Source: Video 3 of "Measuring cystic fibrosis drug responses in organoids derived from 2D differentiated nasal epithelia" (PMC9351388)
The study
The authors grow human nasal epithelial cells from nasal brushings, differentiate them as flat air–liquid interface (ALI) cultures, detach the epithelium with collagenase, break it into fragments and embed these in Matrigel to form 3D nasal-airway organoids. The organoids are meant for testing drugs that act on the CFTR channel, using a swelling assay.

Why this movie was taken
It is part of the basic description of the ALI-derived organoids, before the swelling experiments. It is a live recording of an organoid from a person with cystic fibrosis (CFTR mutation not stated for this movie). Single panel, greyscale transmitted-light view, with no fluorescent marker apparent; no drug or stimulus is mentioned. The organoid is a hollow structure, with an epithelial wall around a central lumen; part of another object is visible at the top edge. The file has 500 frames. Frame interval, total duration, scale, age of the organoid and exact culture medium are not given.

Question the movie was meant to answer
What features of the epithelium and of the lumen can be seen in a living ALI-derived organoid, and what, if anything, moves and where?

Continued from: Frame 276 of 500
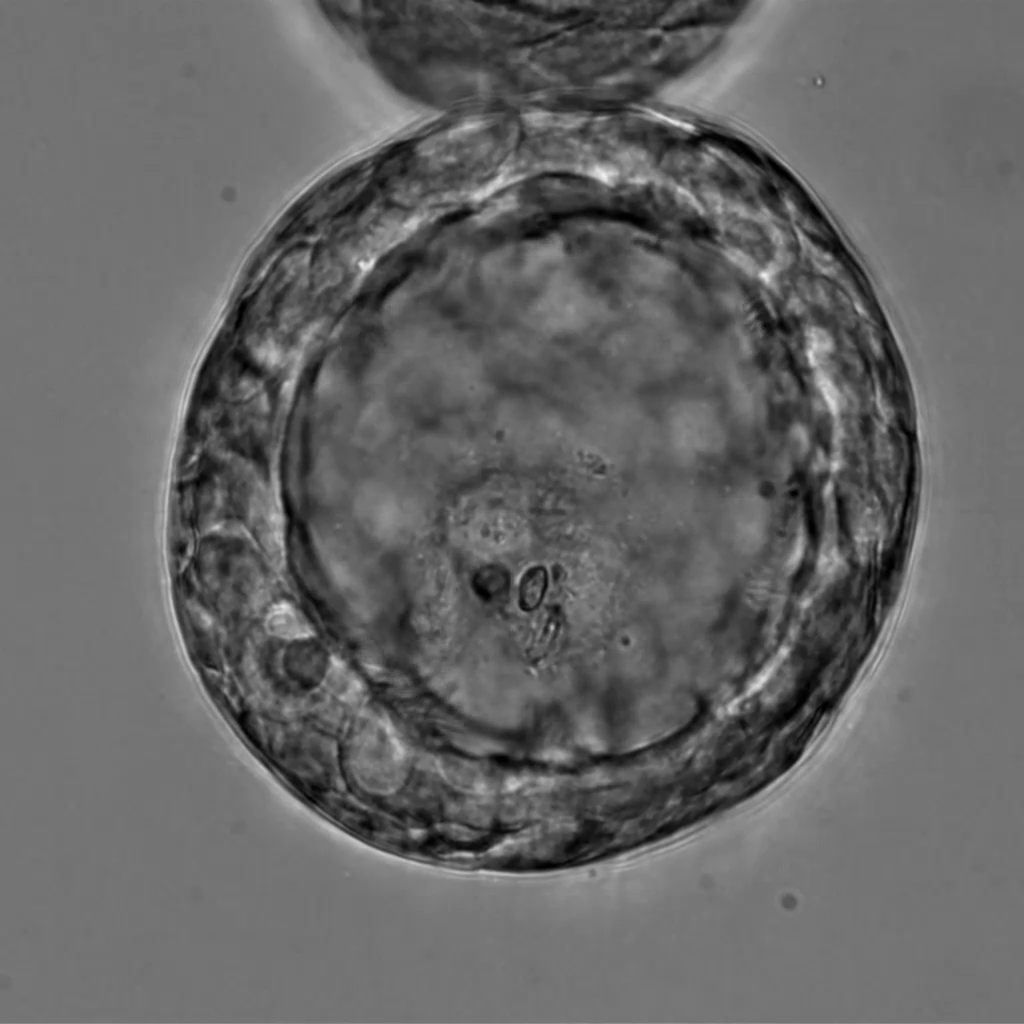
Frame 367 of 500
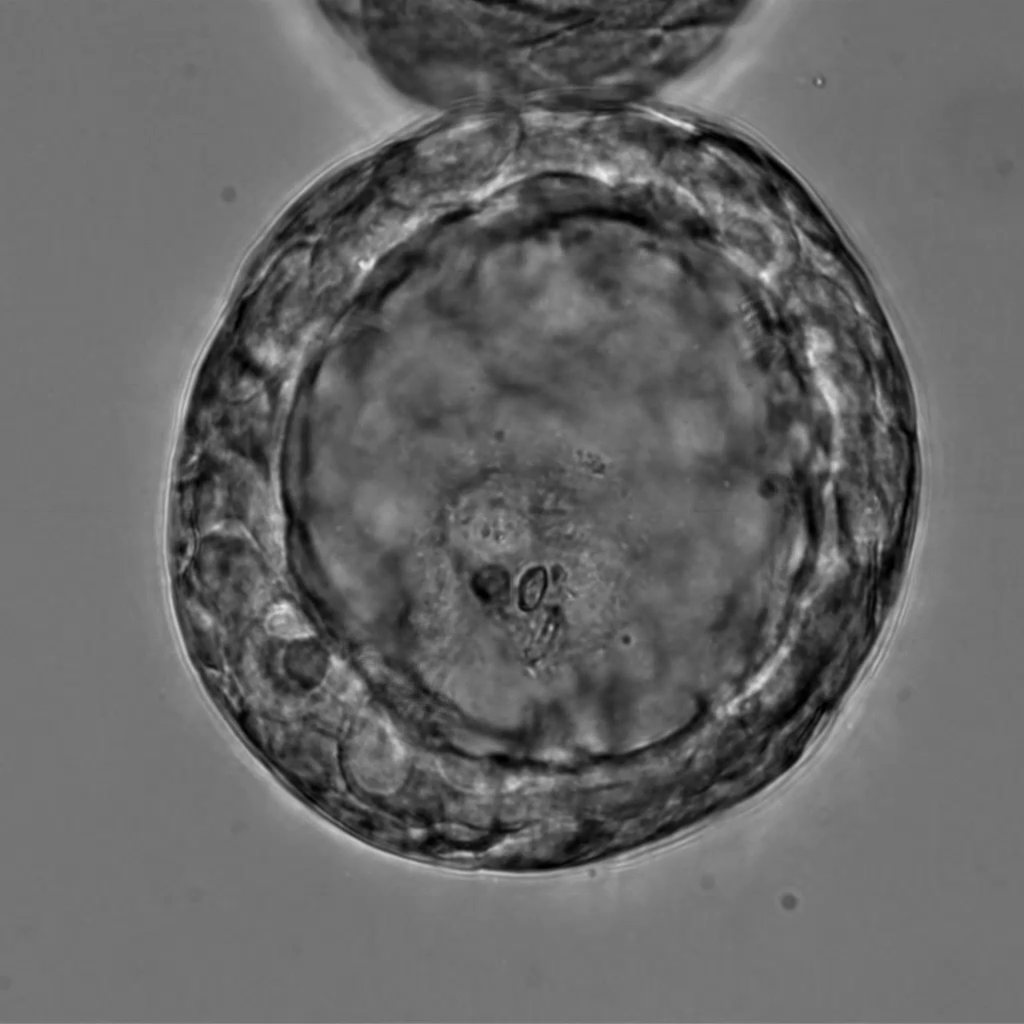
Multiciliated cells still beat at the same sites around the lumen, and the border granule follows the same path on every stroke. It is clear near frames 281, 307, 333 and 359. In the last run it is indistinct at 346 and 349, stands on the wall side of the rounded dark body from 354 to 359, presses against that body at 362 to 364 and is lost by 367. The order matches frames 255 to 271 and the 26-frame spacing persists, so this is the beat of that patch. A granule stuck to cilia or their mucus, or a dense part of the tuft, would behave this way.

Lower on that flank, cilia change from curved loops to short streaks, and the tuft on the opposite upper flank also goes through its shapes, so no patch has visibly stopped.

The pale rounded body and its granules sway rhythmically, so the motion is driven by the cilia more than by Brownian motion. The oval shed body now swings along a different axis from before, as expected if several patches push it at different rates, and still returns to place. The vacuole-like bodies in the wall have neither burst nor emptied, and lumen size is unchanged, so secretion or fluid transport produces no visible net change.

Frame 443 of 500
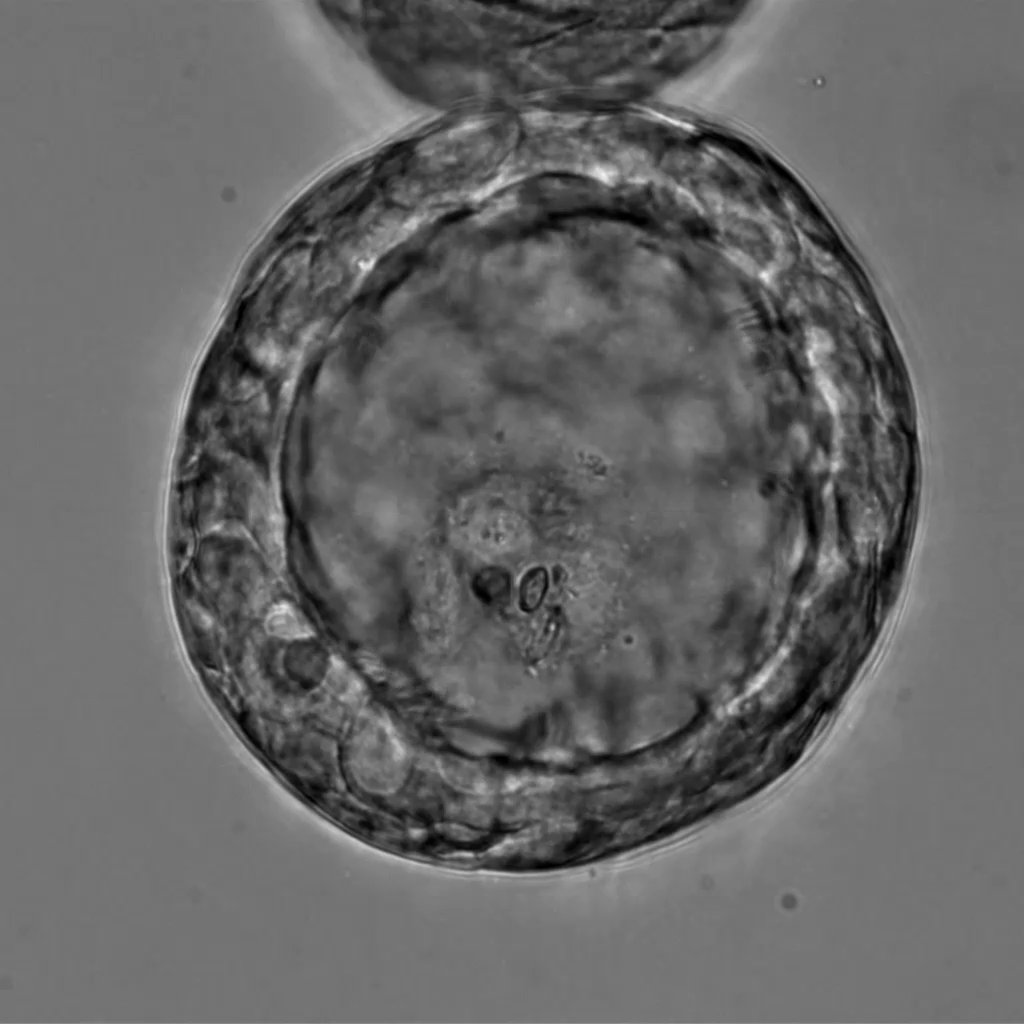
Multiciliated cells still beat at the same sites, and the border granule has repeated its sequence on every stroke, clear near frames 385, 411 and 436. In the last run it is indistinct from 422 to 427, emerges on the wall side of the rounded dark body by 430, crowds against it at 440 and is losing definition by 443. That is what a particle held by cilia or their mucus should do.

Lower on that flank, cilia form loops at 422 to 425, about ten frames before the granule is clearest, then become short streaks by 430. The loops have come at nearly this point of the granule's cycle since the start, so these neighbouring cilia share a rhythm and keep a nearly fixed timing, perhaps because fluid or a continuous mucus layer couples their strokes. The brush higher on the same flank does not keep step: it repeats about every 22 frames and drifts through all phases relative to the granule. Coordination is therefore local. Oblique cilia again stand out on the wall bearing the vacuole-like bodies.

The shed bodies and the isolated particle sway but do not drift. Wall and lumen dimensions are unchanged: sustained beating without visible clearance or swelling.

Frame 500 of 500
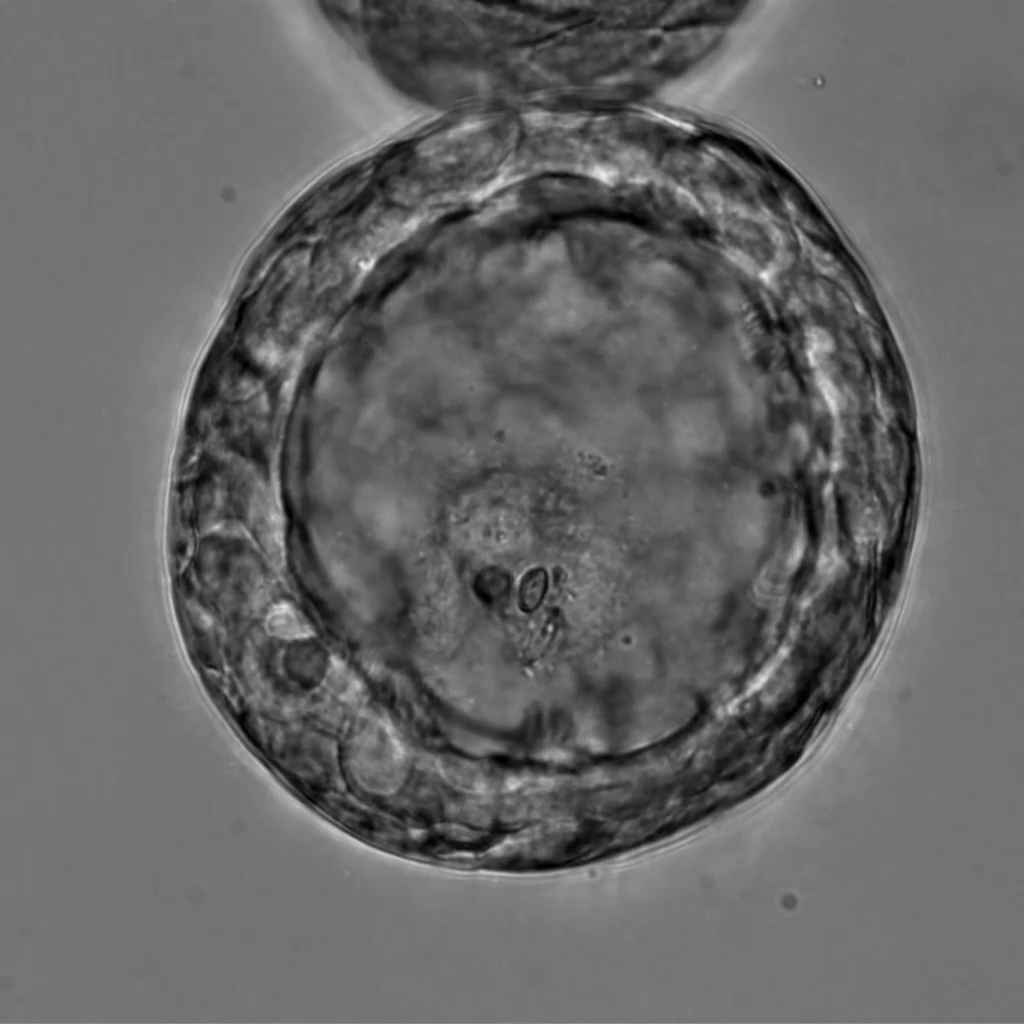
Multiciliated cells finish the recording still beating at the same sites and at an unchanged pace. The border granule is clear near frames 463 and 488, its nineteenth run at a steady 26-frame interval. Low on that flank, cilia loop at 479 and straighten into streaks by 482; the granule then emerges, stands clear at 486 to 489, crowds inward at 492 and fades by 495, and loops are back at 500. The two groups have kept within about three frames of the same timing throughout, which supports local coupling, perhaps through fluid, but does not establish a metachronal wave.

Other patches run at their own pace, from about 18 frames per beat at the pole opposite the neighbouring organoid to about 28 at the curved tuft on the upper flank near the contact. The shed bodies and isolated particle end where they began after swaying with the strokes, and wall and lumen keep their size. The ciliary motors therefore work in this CF epithelium and move the contents to and fro, but produce no visible clearance in the closed lumen. Restraining mucus remains possible but unproven, and CFTR activity cannot be judged without a stimulus.

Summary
The nasal epithelium forms a closed, fluid-filled sphere with its multiciliated apical surface facing inward. Cilia beat from the first frames to frame 500, always at the same places, and each patch keeps its own nearly constant pace: about 18 frames per beat at the pole opposite the neighbouring organoid, 21 on the vacuole-bearing flank, 22 at the brush, 24 to 25 near the contact, 26 at the border granule and 28 at the curved upper tuft. The movie therefore spans only about 18 to 28 beats. Human nasal cilia elsewhere beat at roughly 6 to 9 Hz (PMC8328848, PMC5364668); if these do too, it lasts about 2 to 5 seconds.

Over that time the shed cells and debris sway to and fro at the ciliary pace, by up to about a tenth of the oval body's length, and end where they began. Wall and lumen keep their size to within about 0.1%. Net transport is absent over these beats, though drift over minutes remains possible. So short a recording would not reveal fluid secretion or swelling.

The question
The movie clearly shows a continuous epithelial wall with vacuole-like bodies, an open lumen holding a cluster of shed cells and debris (frame 1), and beating cilia on the inner face, on both flanks and at both poles (compare frames 1, 6, 11 and 22). Motion is strongest at the luminal border, but it reaches the lumen contents, which swing with the strokes; the wall does not move. The movie answers only partly what lies within the lumen: debris that yields and returns fits a mucus gel, but mucus is not labelled. It does not give beat frequency in hertz, CFTR function, or any difference from non-CF tissue. The open lumen is not a CFTR readout by itself: in a related protocol, organoids lose their lumen when the medium is changed (PMC10511861).

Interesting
1. Ciliary patches beat at different rates, differing by about 1.5-fold between the fastest and the slowest, so there is no organoid-wide synchrony. Yet the looping cilia low on one flank keep nearly fixed timing with the border granule, slipping by at most about three frames in 19 beats, while the brush higher on that flank drifts through all phases. Coupling therefore seems to be local. Confidence is high for the different rates and moderate for coupling, because a second, faster rhythm overlaps the loops. Changing fluid viscosity or ablating one patch would test it.

2. A granule at the ciliated border reappears every 26 frames (for example 22, 100, 255, 359 and 488), and the dark body beside it rocks with the same rhythm. It may be stuck to ciliary tips or mucus, or be a dense part of the tuft. Confidence is high for the rhythm, moderate for tethering; focus could contribute. Mucin labelling and a mucolytic would help.

3. Regular beating swings the contents without carrying them. The shed bodies move with a mixture of patch rhythms, so their sway grows, shrinks and turns as the pushes add or cancel. Other nasal organoids show circulating luminal fluid and mucus (PMC7349680), and in CF pig airways elastic mucus strands pull particles back (PMC9060506). Elastic mucus, poorly aligned strokes, or the closed cavity could each explain the lack of transport here. Confidence is high for rhythmic sway without drift, low for its cause. Injected beads, longer recordings, and mucolytic-treated and non-CF organoids would separate these possibilities.

